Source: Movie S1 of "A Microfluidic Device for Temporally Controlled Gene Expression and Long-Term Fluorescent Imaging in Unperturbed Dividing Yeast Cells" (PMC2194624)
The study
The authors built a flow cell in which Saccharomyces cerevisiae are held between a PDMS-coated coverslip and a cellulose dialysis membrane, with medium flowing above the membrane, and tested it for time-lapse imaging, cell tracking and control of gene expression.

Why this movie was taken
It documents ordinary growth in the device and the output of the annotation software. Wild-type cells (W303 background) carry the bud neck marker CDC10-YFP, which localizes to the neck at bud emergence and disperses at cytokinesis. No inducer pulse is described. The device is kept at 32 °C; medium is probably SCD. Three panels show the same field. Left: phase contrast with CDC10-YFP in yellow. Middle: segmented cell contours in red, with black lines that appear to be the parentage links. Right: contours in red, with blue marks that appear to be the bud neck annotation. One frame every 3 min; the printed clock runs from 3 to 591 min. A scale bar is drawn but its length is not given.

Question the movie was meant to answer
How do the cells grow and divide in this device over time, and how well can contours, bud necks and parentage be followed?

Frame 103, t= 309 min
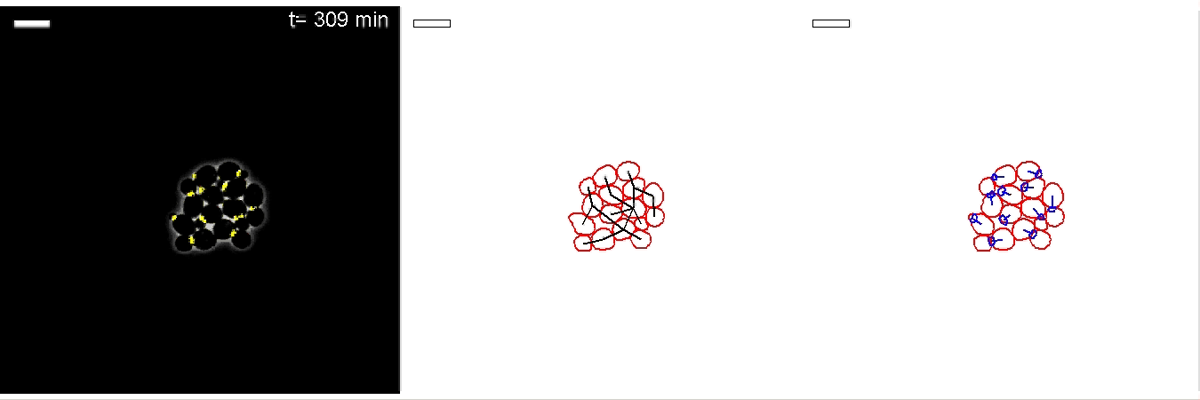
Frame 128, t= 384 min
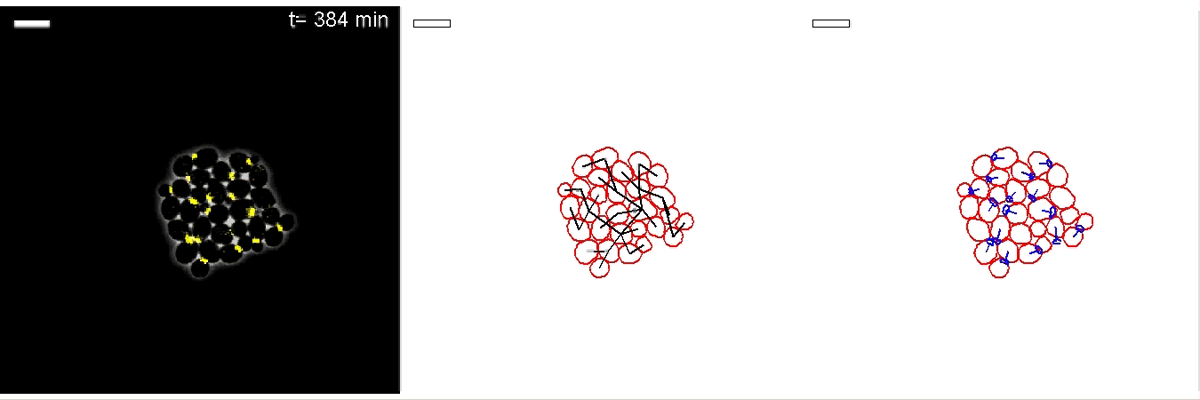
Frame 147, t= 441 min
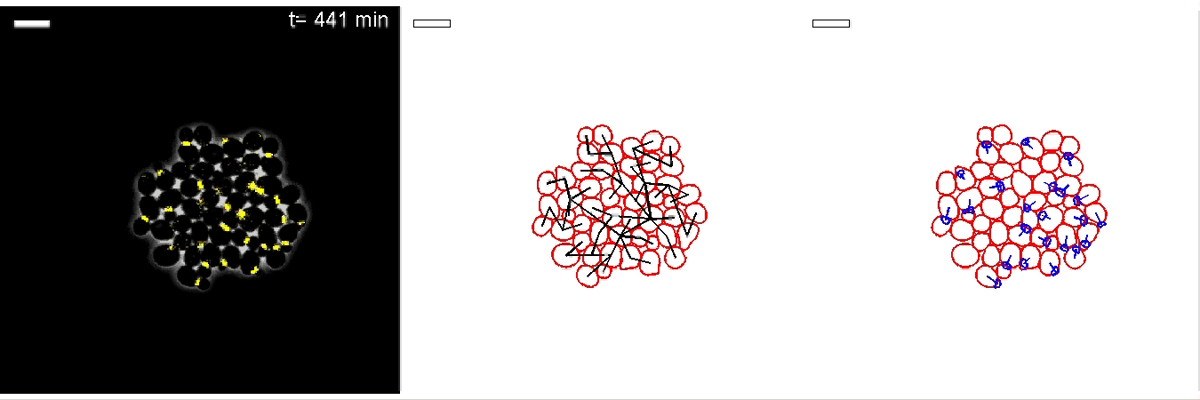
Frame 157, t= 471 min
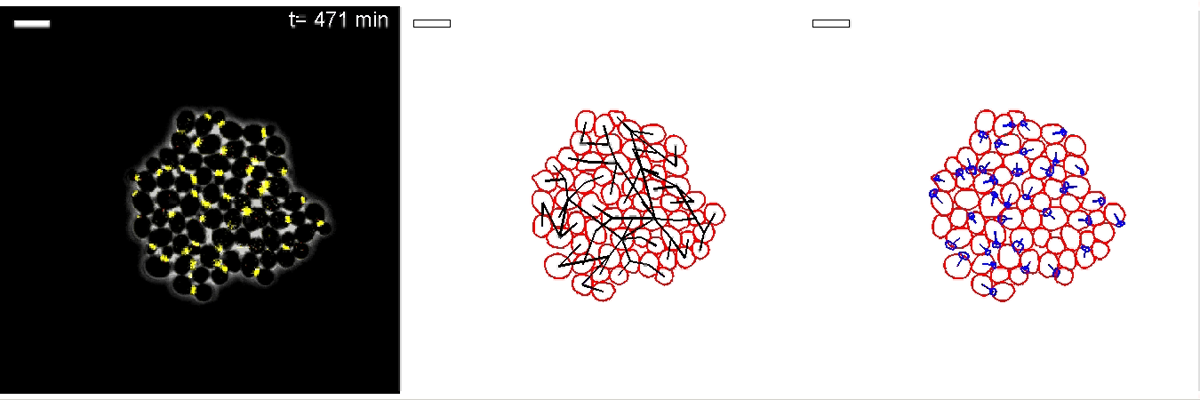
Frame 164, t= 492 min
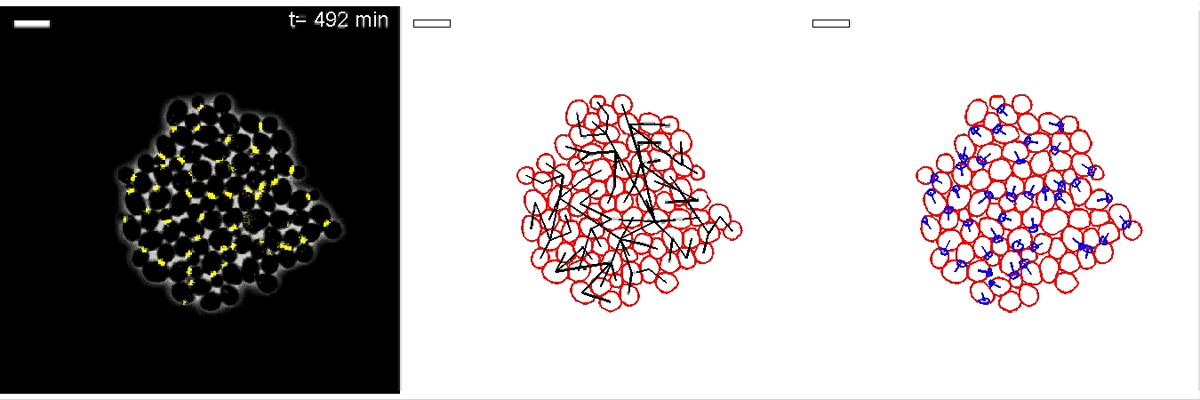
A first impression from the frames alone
Two sides of the colony run about half a cycle apart for roughly two generations. Seen: at 309 min about eleven septin sites are spread over the colony. By 321 min only about five annotated sites remain, all in the left and upper part, while right and bottom are clear. At 438-441 min the pattern is reversed: the right is dense and the left interior nearly empty. By 471-489 min the left is dense again. Inference: left-rich times about 150-168 min apart, with a right-rich time about 120 min after the first, fit 2 and 1.5 cycles of about 80 min. That looks like two antiphase cohorts more than random staggering. Earlier notes treated the 441-471 switch as a local event and did not connect it to 321 min. By 564-591 min the domains are smaller and patchier, as gradual dephasing would predict. Neighbouring kin sharing birth time is the simplest cause; local coupling through medium or contact is less likely but not excluded.

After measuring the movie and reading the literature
Related yeast cells keep shared division timing briefly
In one yeast colony grown from a single founder, two groups of relatives stayed roughly half a division cycle apart for two to three cycles, about as inherited timing alone predicts; the left-versus-right contrast was strong only once, and there family and position cannot be separated.

A yeast colony grown from one founder pair begins nearly synchronous and loses that synchrony over several cycles. The first reader saw septin marks swap sides and proposed two antiphase cohorts. I rebuilt contours, tracks, parentage and neck state from the annotated panels. Founder divisions agree with the wild-type pedigree of Fig 5e, which appears to be this colony.

First, what went against a simple account. The two sides are not the two cohorts: cohort membership predicts only -0.12 of the -0.47 left-right difference at 441 min, and side still matters within cohorts (p=0.006). Finer sub-lineages account for the difference, but each lies almost wholly on one side, so kinship and position cannot be separated. No second colony was available: none of three other movies can test it.

The spatial claim is partly right. At 321 min 6 of 16 cells have necks, with a leftward bias within chance (p=0.60). At 438-441 min the reversal is real: 7 of 21 left cells against 16 of 20 right cells (p=0.002-0.004), and unannotated yellow agrees (235 v 442 pixels). The return to the left at 471-492 min is weak (p 0.20 to 0.03), nearly absent in raw yellow at 489 min (534 v 495). The left-right series has no significant 78-min rhythm; the best diagonal is marginal (p 0.01-0.06).

The cohort claim holds better. Descendants of the cells necked at 321 min lead at 408 (12/12 v 5/18), lag at 441 (6/21 v 17/20) and lead at 480 (20/23 v 14/33), with falling amplitude. An uncoupled branching model covers 4 of 5 later extremes; the 438-min trough falls just outside. Persistence of phase by descent is therefore expected, and kin also lie close together (r about 0.5).

A residue remains. At 441-471 min distance predicts phase slightly beyond time since split (partial r about -0.10), a value reached in 3-5% of uncoupled simulations at 441 min. Cycle lengths showed no response to neighbours' phase (n=87) and no clustering, with modest power. Coupling is unlikely but untested directly.

The paper prints the pedigree, growth curve and mother-daughter timings and says noise quickly destroys synchrony. In what I read it does not discuss sectors. The likeliest account is inherited timing, gradual dephasing and chance layout, in one colony; interest is low.

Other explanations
1. Local coupling or a shared local effect through medium or contact, about 7%. For: the distance effect and the within-cohort side difference at 441 min. Against: cycle length, corrected for mother or daughter type, does not depend on neighbours' phase at birth (rho -0.07, p=0.50, n=87 of 102 cycles) and is not spatially clustered (r 0.017, p=0.21). These tests have limited power and no positive control.
2. Nutrient or flow gradient, about 3%. A lasting gradient should give a lasting side difference; instead the sign changes and the difference is gone after 500 min. The paper expects no nutrient limitation. Flow direction is not known.
3. Chance fluctuation of phases with no kin structure, about 7%. It suffices for the 321-min side contrast and the left-right rhythm, less easily for 438-441 min.
4. Annotation artefact, about 3%. It contributes at 321 min (a missing mark). At 441 min unannotated yellow agrees (235 left, 442 right).
5. Founder-mother versus first-daughter lineage as the two sides: rejected. It predicts +0.05 at 441 min against -0.47 observed, and about -0.04 at 480-489 min against +0.21 to +0.23.

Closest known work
Nearest, PMC2194624 (source, opened): apparently the same colony, with pedigree and timing statistics. Left over: the damped antiphase of the 321-min cohorts and one transient side contrast, in one colony.
PMC13473582 (opened, selected passages): single-cell-derived human stromal colonies show early division synchrony beyond a non-interacting branching model. Same kind of test; here an uncoupled model covers 4 of 5 later cohort extremes.
PMC10313040 (opened, selected passages): HeLa cells released from a block desynchronise at a rate set mainly by cycle-length variability. Same damping principle; differs in artificial synchrony and no spatial pattern.
PMC2756959 (abstract only, not opened): longer G1 in yeast daughters, a source of dephasing.
PMC12306439 (abstract only, not opened): algal microcolonies with lineage tracking and spatial heterogeneity.
No paper on antiphase sectors in yeast microcolonies surfaced in 8 searches of titles and abstracts.

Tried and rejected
A first neck detector (stalk within 3.2 px of the centroid) split budded periods and gave false divisions; replaced after comparison with Fig 5e. A first growth simulation grew too fast; the retuned one is still fast (median 53 v 41 cells at 441 min), so size-matched runs are quoted. Simulated phase statistics at 471 and 492 min are biased because runs end at 513 min and are not used. Taking the two cohorts as an explanation of the two sides failed, as did founder-mother versus first-daughter lineage. The 16-sub-lineage test is degenerate. Contrasts from other reference frames were completed only for 339 min (-0.38, +0.68, -0.30, +0.09 at +39, +78, +117, +156 min) before a check stopped with an error. Movie S2 red spots could not be scored as necks because speckle and frames with red background dominate. 36 late buds have no cytokinesis and were not treated as independent cells. A check was empty.

